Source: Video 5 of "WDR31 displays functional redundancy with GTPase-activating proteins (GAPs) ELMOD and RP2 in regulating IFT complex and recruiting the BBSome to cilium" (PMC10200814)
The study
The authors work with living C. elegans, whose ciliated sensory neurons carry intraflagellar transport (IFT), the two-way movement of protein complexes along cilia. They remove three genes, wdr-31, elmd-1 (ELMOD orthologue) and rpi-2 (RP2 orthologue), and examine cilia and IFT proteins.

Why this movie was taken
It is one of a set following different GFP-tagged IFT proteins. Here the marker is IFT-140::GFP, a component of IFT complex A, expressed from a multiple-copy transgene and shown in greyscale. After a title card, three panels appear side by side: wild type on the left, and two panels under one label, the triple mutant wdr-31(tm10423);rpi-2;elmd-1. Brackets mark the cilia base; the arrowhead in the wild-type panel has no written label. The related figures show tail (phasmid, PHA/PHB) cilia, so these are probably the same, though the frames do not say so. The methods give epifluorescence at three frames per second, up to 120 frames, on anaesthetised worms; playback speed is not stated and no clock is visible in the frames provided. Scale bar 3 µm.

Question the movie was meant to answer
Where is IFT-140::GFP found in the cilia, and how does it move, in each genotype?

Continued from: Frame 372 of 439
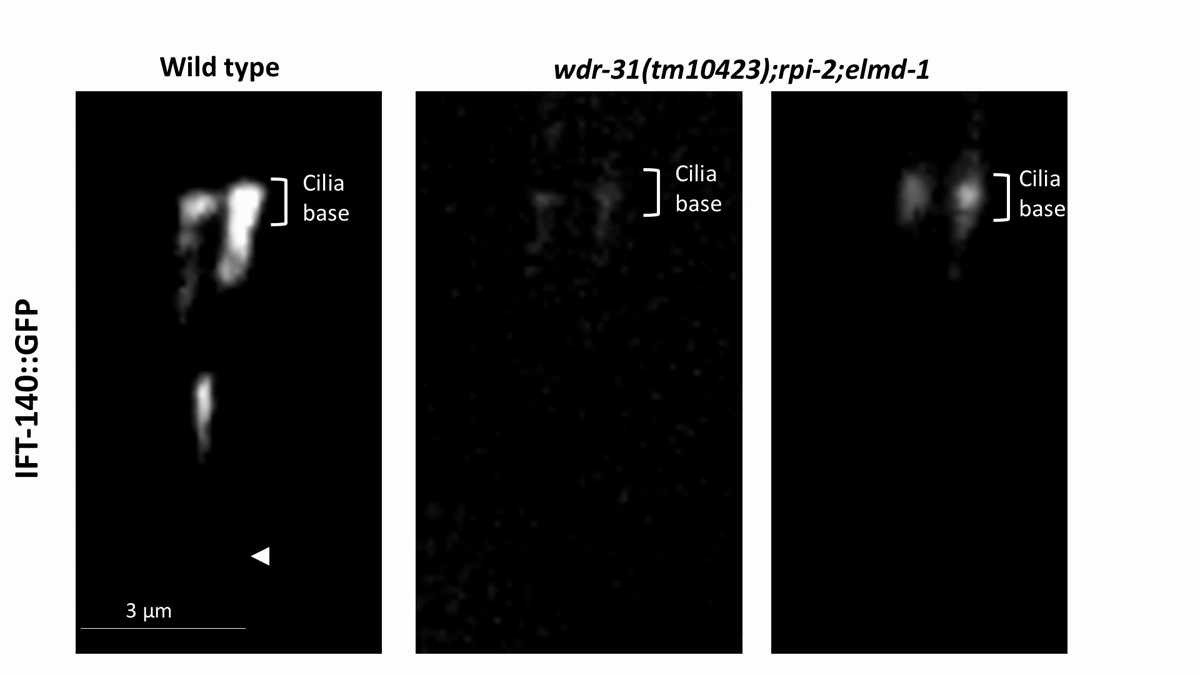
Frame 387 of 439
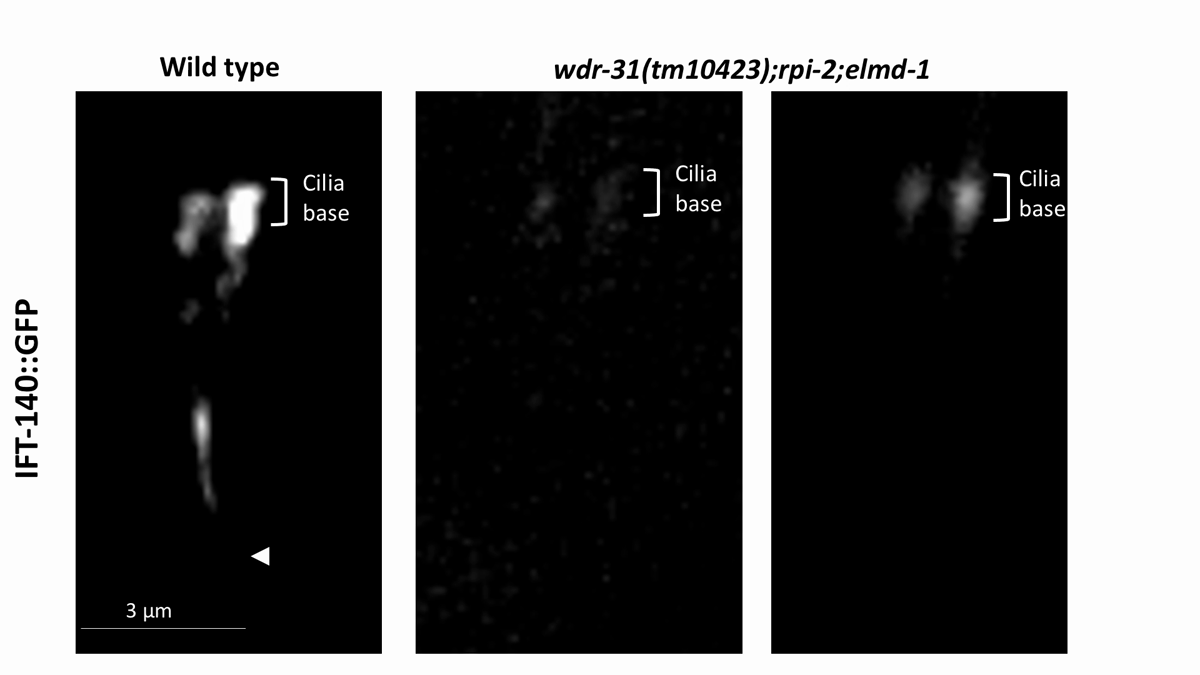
Wild-type neurons hold IFT-140 at the mid-shaft, then release it distally. The cluster that climbed from the junction merges with the slower one ahead, condenses near 3.8–4 µm and drifts only slightly through most of the interval, although its trains had been moving steadily before they arrived. A faint patch then emerges near 5.4 µm and drifts slightly tipward. Finally, the cluster thins into a thread that joins the patch and reaches about 5.7 µm. This hold and release, with no returning group visible to meet it, is the clearest support yet for a pause near the middle-to-distal boundary; a change of motors is one possible cause, but the movie does not report motors. The patch could be a small train released early, a returning one, or a focus effect. Nearer the base, a small cluster separates from one pool and edges toward the junction, while the partner's stream thins.

In the better-lit mutant, one cilium briefly extends faint IFT-140 to about 1.5 µm before it fades, so entry probably continues weakly. The dim mutant remains untrackable.

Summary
Sensory neurons, probably phasmid PHA/PHB, hold complex A at the ciliary base, send it tipward on IFT trains and, in the wild type, visibly bring some back. Times are movie frames; 101 distinct images run from 87 to 390, then the sequence repeats. Speeds assume images a third of a second apart.

In the wild type, IFT-140 occupies the cilium to about 7 µm at frames 87–109. Clusters leave the basal pools, pass the junction of the two cilia and travel at about 0.4–0.6 µm/s, reaching 0.6 µm/s or more distally. The distal cilium fills and empties repeatedly (172–321). Two returning groups can be followed: 5.9 to 4.1 µm (203–233) and about 4 to 3 µm (297–316). IFT-140 reaches almost 6 µm again by 356, and a held cluster releases a thread by 387.

In the better-lit triple mutant, successive clusters also move tipward (87–272), at roughly 0.6–1 µm/s, but fade near 3–3.5 µm, with a few reaching 4.3–4.6 µm (122–134, 188). The reach then falls to about 2 µm by 321 and 1.5 µm by 387. Basal signal fades in every panel, consistent with bleaching, so part of this late decline is loss of detection. In the dim mutant one cluster can be followed (97–133).

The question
The movie answers it largely for the wild type. IFT-140 lies at the base and along the cilium and moves tipward in clusters throughout; return is seen directly twice (203–233, 297–316). In both mutants, the base and proximal shaft are labelled, distal signal is reduced even at the first image (87), and tipward movement persists. Loading, entry and anterograde transport are therefore not abolished. IFT-140 shows no lasting build-up, only a brief stalled spot near 4.6 µm (122–134). In companion movies of the same genotype, OSM-6 and OSM-3 are parked near 4.3–4.7 µm and again near 7 µm, so these axonemes can be long and distal complex A is probably sparse rather than lacking a track. Return in the mutant, and a reliable speed or frequency difference, remain unresolved, with only two cilia pairs, one very dim.

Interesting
1. Wild-type IFT-140 is densest about 3.8–4.1 µm from the base. Some of that is outgoing and returning trains meeting (221–233), but clusters also hold there with no returning group visible (349–387). Trains may pause at the middle-to-distal boundary. Confidence is moderate for a pause and low for its cause, since other work places the kinesin-II to OSM-3 handover just beyond the transition zone (PMC11043347). Kymographs with both motors labelled, and in *kap-1* or *osm-3* mutants, would test it.

2. IFT-140 in the better-lit mutant fades or stalls (about 3–4.6 µm) close to where IFT-B and OSM-3 are parked in companion movies (4.3–4.7 µm), yet IFT-140 does not accumulate. Complex A may separate from trapped IFT-B and leave, while IFT-B stays behind. Confidence is low, because the worms and exposures differ. Two-colour imaging of IFT-140 and OSM-6 in one triple-mutant cilium would test it.

3. Distal complex A comes in bursts, and the two wild-type cilia often release clusters at different moments (172, 321, 387); mutant cilia do so too (115–140, 224–272). Each cilium may gate its own loading. Confidence is moderate for bursts and low for independence, since overlapping cilia and focus could mislead. Single-copy tagging of one neuron with faster imaging, or bleaching the shaft and timing refilling, would test it.

Signal in the dendrite behind one better-lit mutant base is not in itself abnormal, because wild-type complex A is delivered along dendrites on vesicles (PMC11970479).

